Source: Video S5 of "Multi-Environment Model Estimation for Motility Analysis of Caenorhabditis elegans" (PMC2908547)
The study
The authors present MEME, software that separates a nematode from its background and traces its centreline ("skeleton") in movies of worms moving in different environments. The user outlines the worm and marks its width in a single image; the software builds intensity models of worm and background from it and applies them to the other images. The authors compare its output with intensity thresholding.

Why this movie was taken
It is the shallow-channel swimming example among the test environments, one where lighting may not be uniform. A young adult wild-type (N2) C. elegans, about 1 mm long, swims in a narrow acrylic channel filled with M9 buffer. There is no fluorescent marker. Left: raw greyscale image. Middle: binary segmentation from MEME (white = pixels assigned to the worm). Right: raw image with the computed skeleton overlaid in red. Stated acquisition is 125 frames per second at 1/400 mm per pixel; the movie panels may be rescaled, and no clock or scale bar is printed.

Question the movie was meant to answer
How well do the segmentation and skeleton follow the worm's body from frame to frame in this environment?

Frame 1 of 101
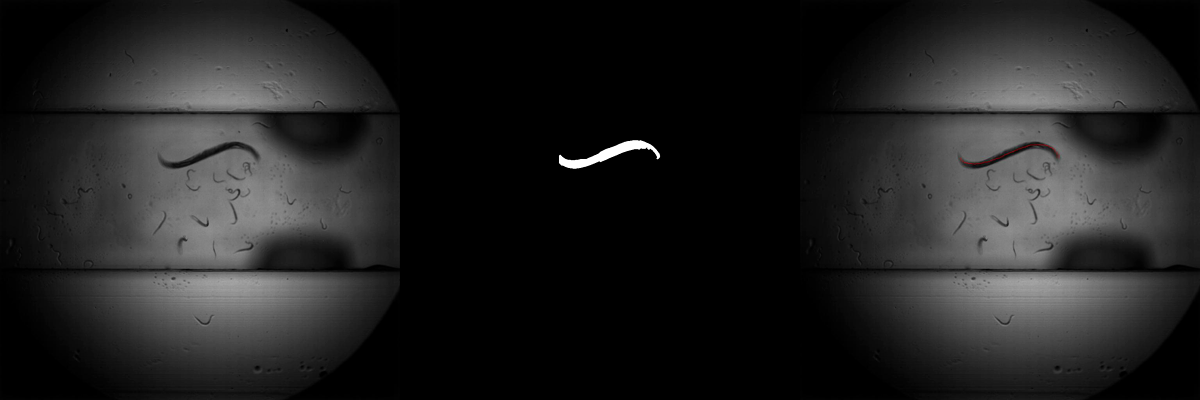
The system is an adult swimming nematode whose motor circuit, muscles and elastic body work against the surrounding liquid. In C. elegans, four longitudinal bands of body wall muscle lie beneath a flexible cuticle, around a pressurised interior. Cholinergic motor neurons contract muscle on one side while GABAergic neurons relax the opposite side, producing dorsoventral bends. Stretch feedback helps pass each bend along the body. At this size viscosity dominates, so the worm cannot coast: thrust comes from travelling bends meeting more drag sideways than lengthwise. Other work puts swimming in M9 at roughly two beats per second, so 101 frames at the stated 125 per second would cover only one or two cycles.

The worm is now caught within an undulation: it holds two opposite bends joined by a straighter midbody, implying opposite muscle bands are shortened in the two halves. One image cannot show which way the bends travel. One end tapers in the mask and the other ends abruptly, but head and tail remain uncertain because pale, translucent tips may be partly missed. About a dozen thin, curved bodies up to roughly a quarter of its length lie nearby, probably young larvae. The mask captures the S-shaped adult and excludes the channel walls and these neighbours, and the skeleton follows the main curve. The movie will test whether that fit survives as the bends change.

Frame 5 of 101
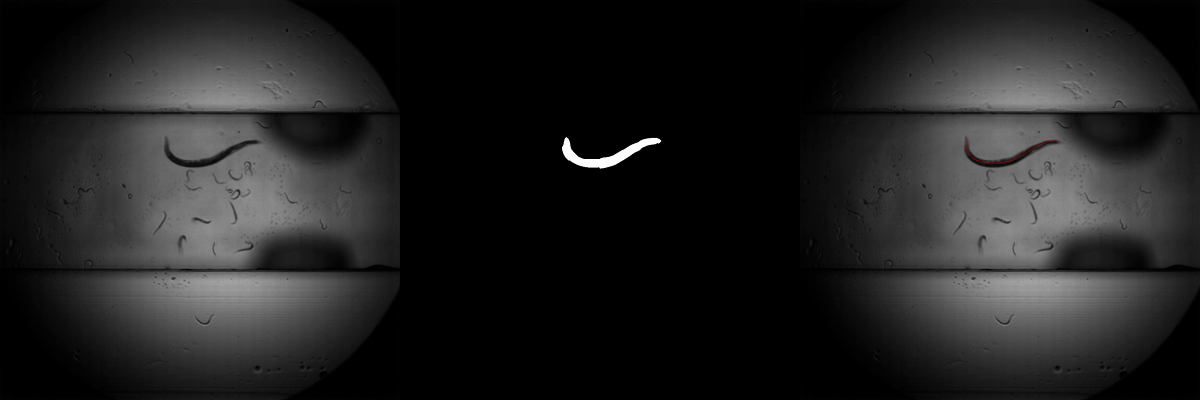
The worm is passing its bends along the body from the left end to the right, the travelling wave that generates thrust. The left-hand bend deepens and its trough shifts toward midbody, while the opposite bend slides to the right end and flattens as it runs out of body. Muscle on the inside of the left bend is probably contracting while its opposite band relaxes, with activation spreading rightward. If the worm is swimming forward, the left end is the head, since forward waves run head to tail; a reversal would swap this. Neither end shows clear net progress yet.

The wave advances by roughly a sixth of a cycle in four frames, so the movie may hold about four cycles, not the one or two suggested earlier. At 125 frames per second that would be unusually fast, so frames may have been skipped. The mask follows the deepening bend, and the left end, abrupt before, now tapers, so its earlier bluntness was probably a segmentation error.

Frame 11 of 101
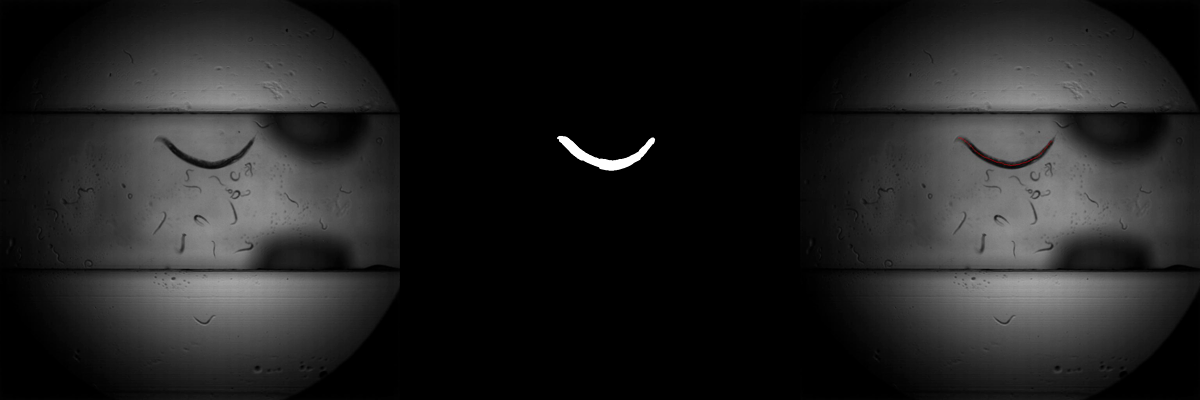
The worm is carrying one bend through its midbody while its left end begins the next half-cycle. The two-bend posture first becomes a single deep C: the trough moves rightward, the old opposite bend runs off the right end, and that end curls up with it. Then, mainly over the last two frames, the left end uncurls and swings outward, straightening the front of the C. This suggests that muscle on the inside of the curve is relaxing at that end and the opposite band is taking over, while the midbody inner muscle stays shortened. A change of side starting at the left end strengthens the case for a left-to-right wave. By frame 11 the right end is drawn out into a fine translucent point, as in a hermaphrodite's tail, while the left end is broader and rounded, so the head is probably on the left and the worm is swimming forward.

The trough moves about a sixth of a body length in six frames. Speed alone does not give the length of a cycle until the wavelength is known. Net progress is still unclear because the posture change shifts both tips. Mask and skeleton follow the main curve, though the pale left tip is less certain.

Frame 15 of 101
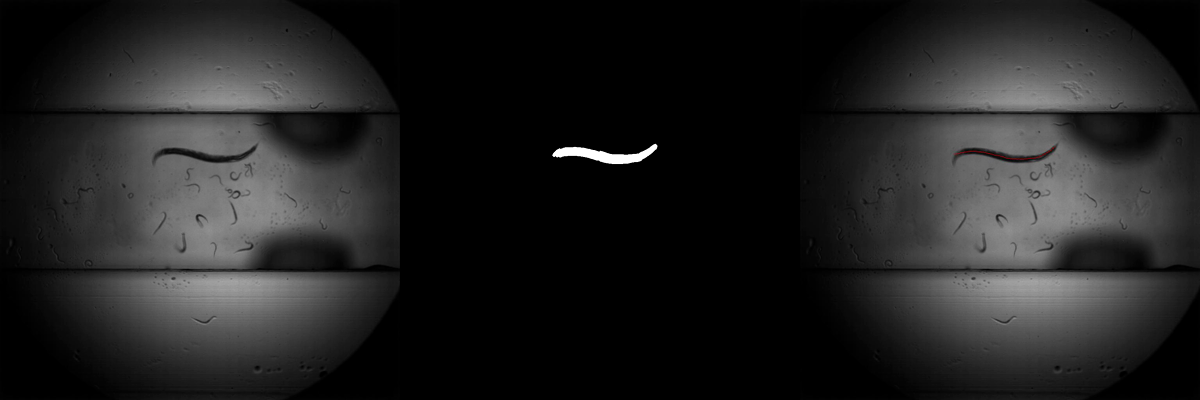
The worm is now establishing the next half-cycle: a bend of the opposite sign starts at the left tip and spreads rightward, turning the C into a shallow S. The tip hooks over first, then the front third arches, while the old bend shifts slightly rightward and flattens and the right end stays curled up. Muscle on the new inner side is probably contracting progressively from that end as the former inner band relaxes. This sequence further supports a head on the left and a wave running from head to tail. The greater end-to-end span comes from straightening, not clear forward progress.

This S has roughly the reverse bends of frame 1, so half a cycle takes about 14 frames. Three to four cycles would then fit in the movie, which at 125 frames per second means an unusually fast 4–5 Hz, so skipped frames remain plausible. The mask follows the body but cuts off the pale, hooked left tip, so the skeleton probably underestimates head bending.

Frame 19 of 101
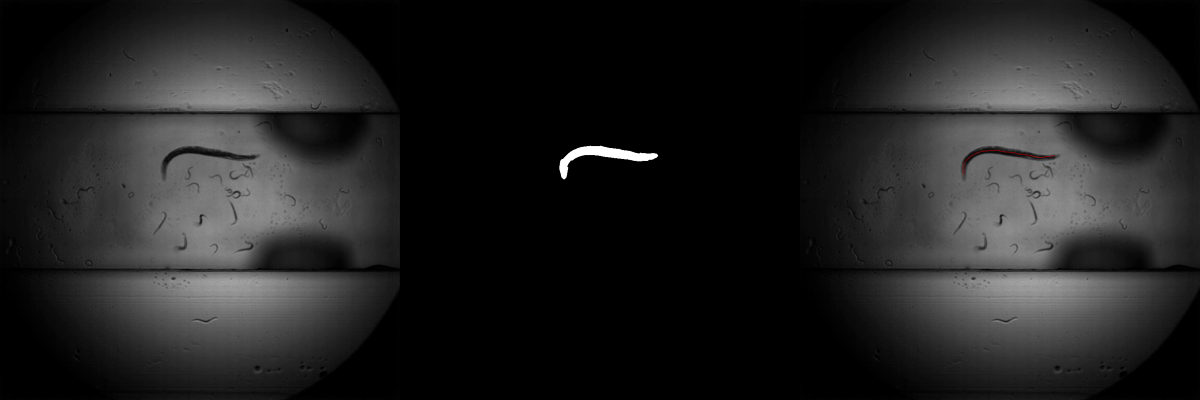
The worm is driving the new half-cycle to full depth at its front while the previous one dies out at the rear. The left third curls from a small hook into a bend of nearly a right angle, whose crest shifts toward midbody. Meanwhile the old opposite bend flattens and the right tip uncurls until the rear half is almost straight. Muscle on the inside of the front bend is probably still shortening, while the rear is between phases, its formerly contracted side relaxing before the new wave arrives.

This repeats, on the opposite side, the change described up to frame 5, which supports a half-cycle of about 14 frames. Stronger bending at the left also fits a head there, since in other work swimming bends are largest anteriorly. The left tip swings inward while the right end hardly shifts, so no clear net progress shows.

The mask regains the missing left tip as a thin stub that thickens over successive frames. Part of the apparent head bending in the mask is therefore recovered segmentation, though the raw image confirms the bend.

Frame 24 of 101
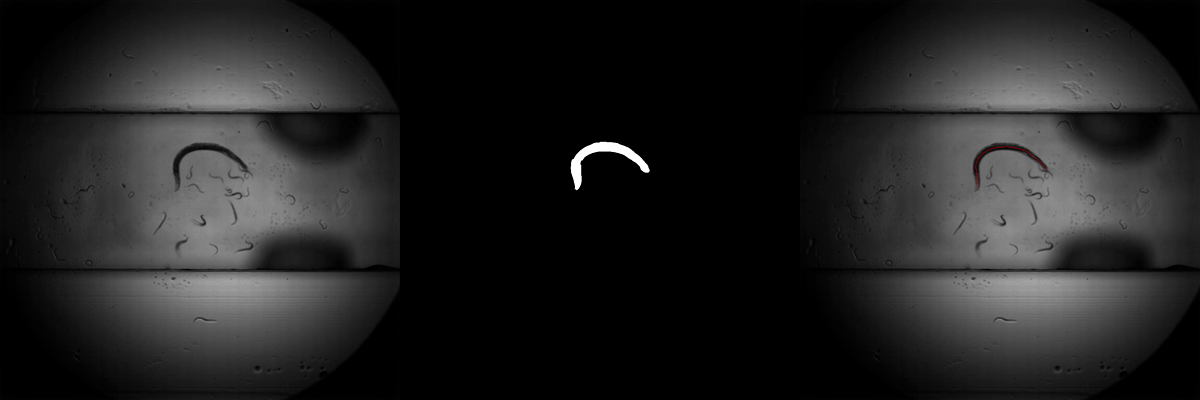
The worm is carrying the new bend from its front third into midbody and on to the rear, so one side of nearly the whole body is now shortened. The crest moves back toward midbody. The almost straight rear half first tilts, then curves to the same side as the front, leaving a single C that mirrors the one seen about half a cycle earlier. Inner-side muscle activation has probably reached the rear, where the former inner band has relaxed, though elastic recoil and drag could contribute.

Over the last two frames the left tip stops curling inward and begins to straighten, probably the first sign of the next switch of sides. The earlier C began opening at its left end about 14 frames ago, which supports that half-cycle estimate. Both ends draw together as the C closes, so no net progress is evident.

The mask follows the arch, but a step where the left tip joins the body suggests its width is still underestimated there.

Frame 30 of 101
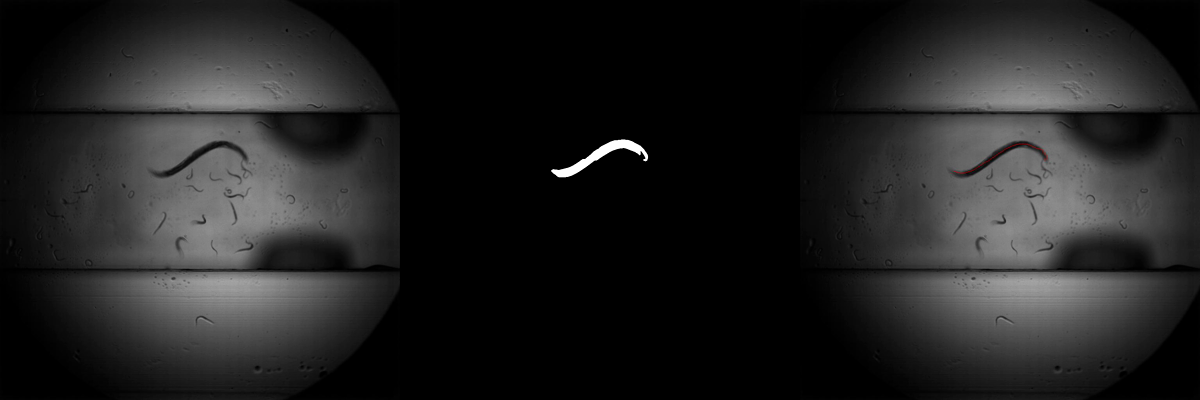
The worm is switching sides again at its front while the bend it has just made travels to the rear. The left tip turns outward first, then the front third swings out and straightens, and by frame 30 it curves the opposite way. Muscle on the former outer side is probably now shortening there as the old inner band relaxes. Meanwhile the crest moves rearward by about a sixth of a body length, and the rear curls more steeply until about frame 29, so its inner muscle is probably still active after the front has switched.

The shallow S now resembles frame 1, giving a full cycle of about 29 frames and about three and a half cycles in the movie. The tip's outward reach in this interval comes mainly from uncurling. Between the matching postures of frames 1 and 30, however, the body's centre has moved toward the left end by almost a tenth of a body length. That slow progress is what forward swimming with the head on the left should give.

At the right end, the mask develops a hole that opens into a thin hook. This is probably a segmentation failure at the pale, thin tail, which is touching a small larva, so tail curvature there is unreliable.

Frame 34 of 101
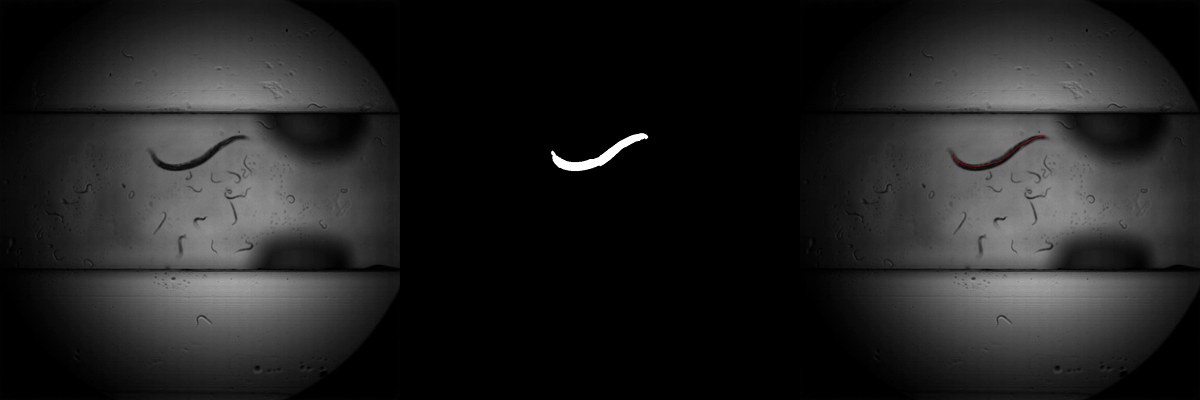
The worm is deepening the new front bend and sending it rearward, as it did about 29 frames earlier, which supports that cycle length. The left tip swings over steadily and the trough moves toward midbody by roughly an eighth of a body length. Meanwhile the opposite bend slides to the right end and flattens, and that end sweeps sideways as it uncurls. Inner muscle is probably still shortening at the front, while the rear inner band relaxes; elastic recoil may help the rear straighten.

The strongest opposite bends lie about two-thirds of a body length apart along the worm, so one full wave is at least a third longer than the body. In other work, such long waves mark swimming in thin liquid, whereas crawling on agar packs more than one wave into the body (PMC4277086). Compared with the same posture at frame 5, the body has advanced headward by about a tenth of its length.

The mask's false hook shrinks as the right end straightens, supporting a local segmentation failure. A small step in its midbody outline and a notch behind the left tip have no obvious counterpart in the smooth raw body.

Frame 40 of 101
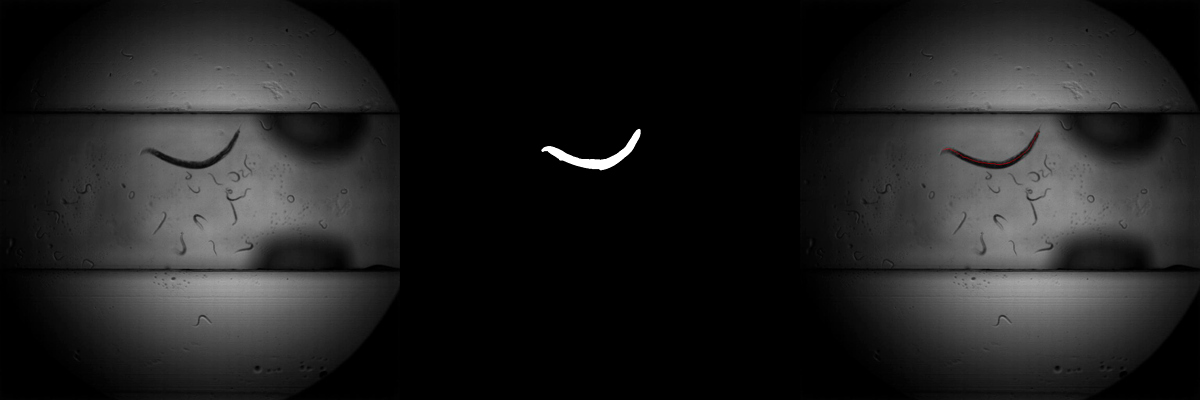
The worm is carrying its bend into the rear while the front starts to switch sides again. The rear half first straightens, then from about frame 37 curls to the same side as the midbody, briefly making a single C. The left tip hooks outward from about frame 36, and the front third then swings out and flattens. The trough moves rearward by about a sixth of a body length. Inner muscle is probably now active in the rear and relaxing at the front. This is the posture of frame 11, 29 frames later, so the rhythm is steady.

Against that matching posture the whole body lies about a tenth of a body length farther toward the head, so each beat yields only a small forward step. The right end again shows the drawn-out, needle-like point of a tail, which agrees with forward swimming.

The mask nearly severs the pale left tip, then regains it. Its steps near that tip and at midbody stay almost fixed in the field while the body slides past, so they probably reflect local background or software boundaries, not anatomy.

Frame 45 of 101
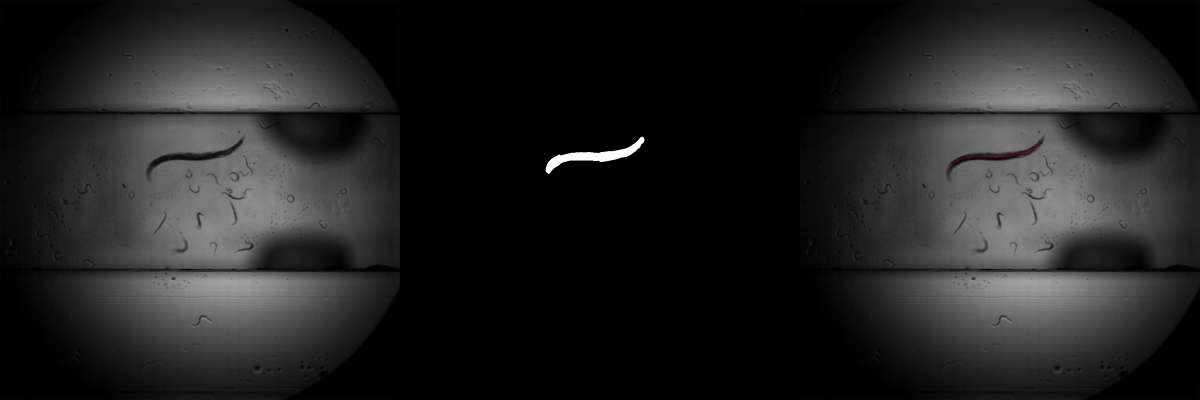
The worm is starting the next half-cycle, turning the C into a shallow S as a bend of opposite sign grows from its left tip into the front third. The tip swings across steadily, by about a fifth of a body length, and the front arches behind it. The midbody straightens, while the old bend flattens and persists mainly at the right end. Muscle on the new inner side is probably shortening at the front as the former inner band relaxes farther back.

The midbody moves sideways against the swing of both ends, as expected when viscous drag must nearly balance along a body with negligible inertia. Frame 15 showed this posture, so the 29-frame rhythm holds. Both tips now shift slightly rightward, which is rocking within the cycle: compared with frame 16 the body still lies about a tenth of a body length farther toward the head.

The mask widens the thin left stub but ends bluntly, short of the faint hooked tip by nearly a tenth of the body, the same weakness as in frame 15. Its front and midbody steps stay fixed in the field, further supporting a software or background cause.

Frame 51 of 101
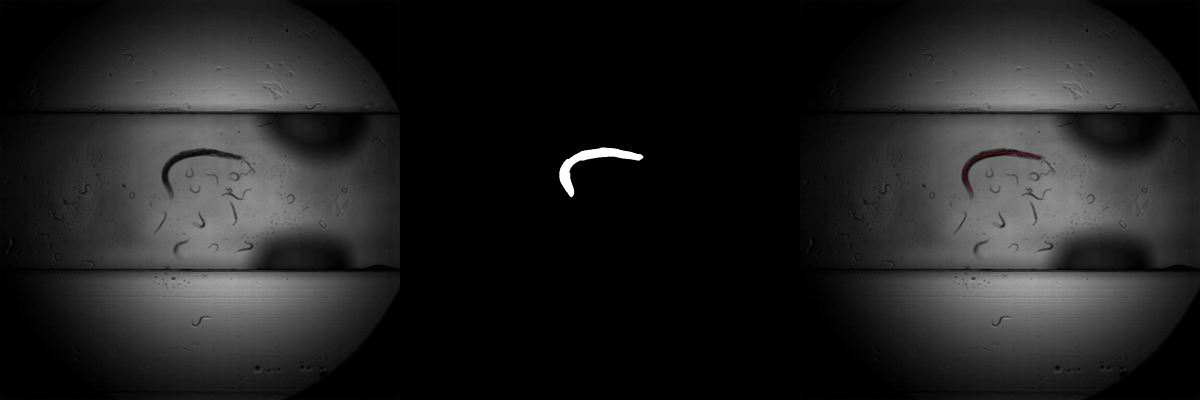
The worm is driving the front bend past a right angle and passing it into the rear, so the shallow S becomes a C. The left tip turns inward until it points back under the body. The right end first loses its upward curl, is nearly straight by frame 49, then tilts to the front's side by frame 51. Inner muscle is probably still shortening in the front, while the rear's old inner band relaxes and its opposite band takes over, with drag and elastic recoil helping.

Because one bend can occupy nearly the whole body, half a wave must be almost as long as the worm. Head and tail directions differ by about 130 degrees, more than at any earlier C, so this beat bends the worm unusually far to one side. Compared with frame 22, at the same phase, the body has advanced by about a tenth of its length.

The mask adds the missing left tip as a thin stub at frame 48 that fills out by frame 49, repeating the recovery around frame 19. Front bending in the skeleton is therefore more reliable late in this interval.

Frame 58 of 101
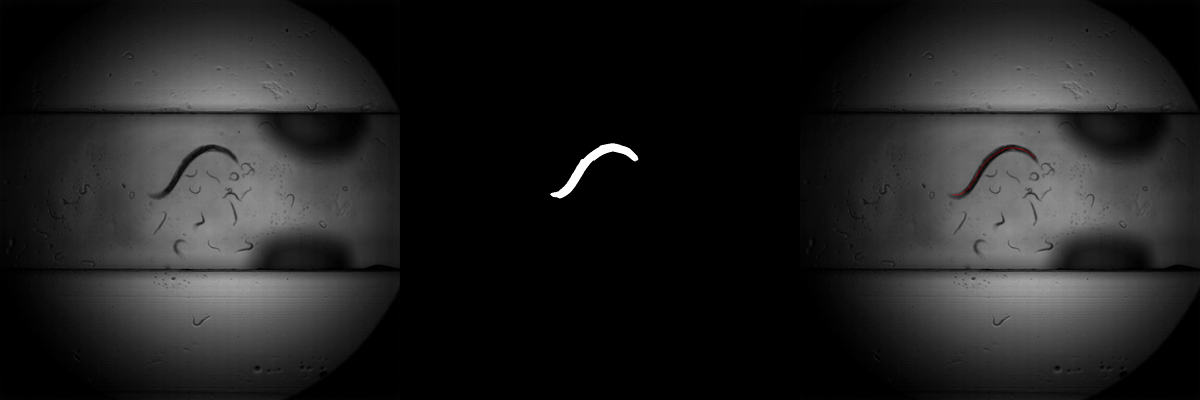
The worm is switching sides at its front again while the bend it has just completed moves to the rear. The left tip hardly moves until frame 53, then swings outward by about a fifth of a body length by frame 58. The front third straightens behind it and the tip hooks the opposite way. Elastic recoil could help straighten the front but could not readily carry the tip past straight, so muscle on the former outer side is probably now contracting. Meanwhile the rear goes on curling more tightly up to about frame 58. In other work, B-type motor neurons sense bending ahead of them and induce the same bend behind (PMC5780042), which would fit this delay.

This repeats frame 30 about 29 frames later, completing roughly two cycles. The tip's outward reach is uncurling, but between frames 29 and 58 the body itself advances about a tenth of its length. Its path now also drifts toward the lower wall and its axis tilts that way, so the deep one-sided bend before was probably part of a gentle turn.

The mask follows the change but leaves the tip as a thin stub. Its front step stays at one height across the channel as the body slides past, further evidence of a software or background boundary.

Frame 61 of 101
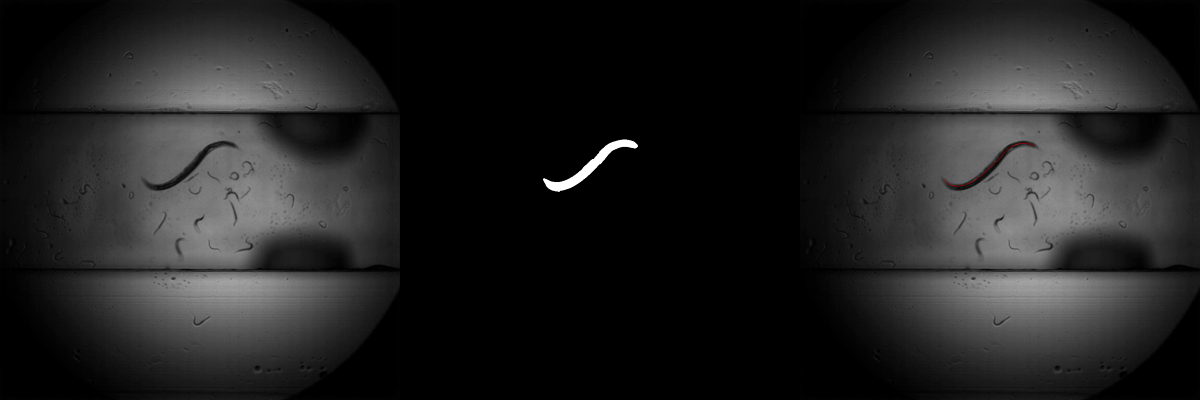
The worm is building the next front bend while the old, opposite bend runs off the rear, opening a third cycle. The left tip turns further toward the new side each frame, first reaching outward and then mostly sideways, and the front third curves more strongly behind it. Inner muscle there is probably still shortening. The old bend's crest moves rearward by about a ninth of a body length, and the right end begins to uncurl, so its inner band is probably relaxing, helped by elastic recoil.

Both ends sweep to the same side while the midbody moves the opposite way, again as expected if drag forces nearly balance. The right tip hardly moves lengthwise within these three frames, but against the same phase at frame 32 the body is a little over a tenth of its length further on, partly toward the lower wall.

The mask's false hook from frame 30 does not return at this phase. The tail now hangs clear of the small larvae, so that failure probably depended on contact with one of them. The upper-edge step at midbody stays at one height while moving along the body, consistent with a software or background boundary.

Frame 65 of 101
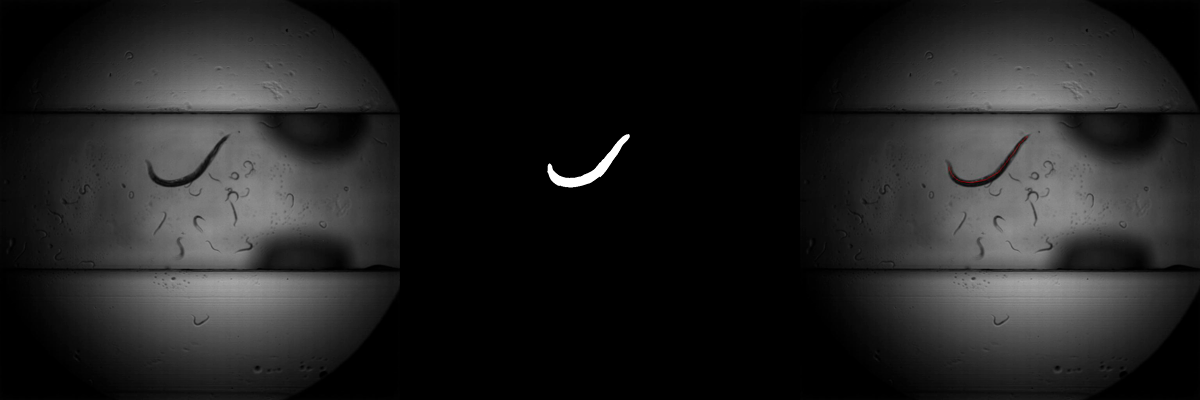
The worm is deepening its front bend and carrying it into midbody while the opposite bend runs off the rear, turning the S into an open C. The left tip swings steadily to the new side and by frame 65 stands nearly crosswise to the channel. The trough reaches about an eighth of a body length farther back, mostly in the last two frames. Inner muscle is probably still shortening through the front half. The right end uncurls until the rear is nearly straight, so its old inner band is probably relaxing, with elastic recoil helping, before the new wave arrives.

The right tip first moves sideways, then toward the left end as the C closes, so it is a poor guide to progress. The midbody sweeps onto a small larva lying beneath it, so the beating adult meets its neighbours as well as the liquid.

The mask follows the posture and does not take in the larva. Its upper-edge step keeps one height and its lower-edge step keeps its position along the channel, as if the body were crossing the corner of a rectangular processing region.

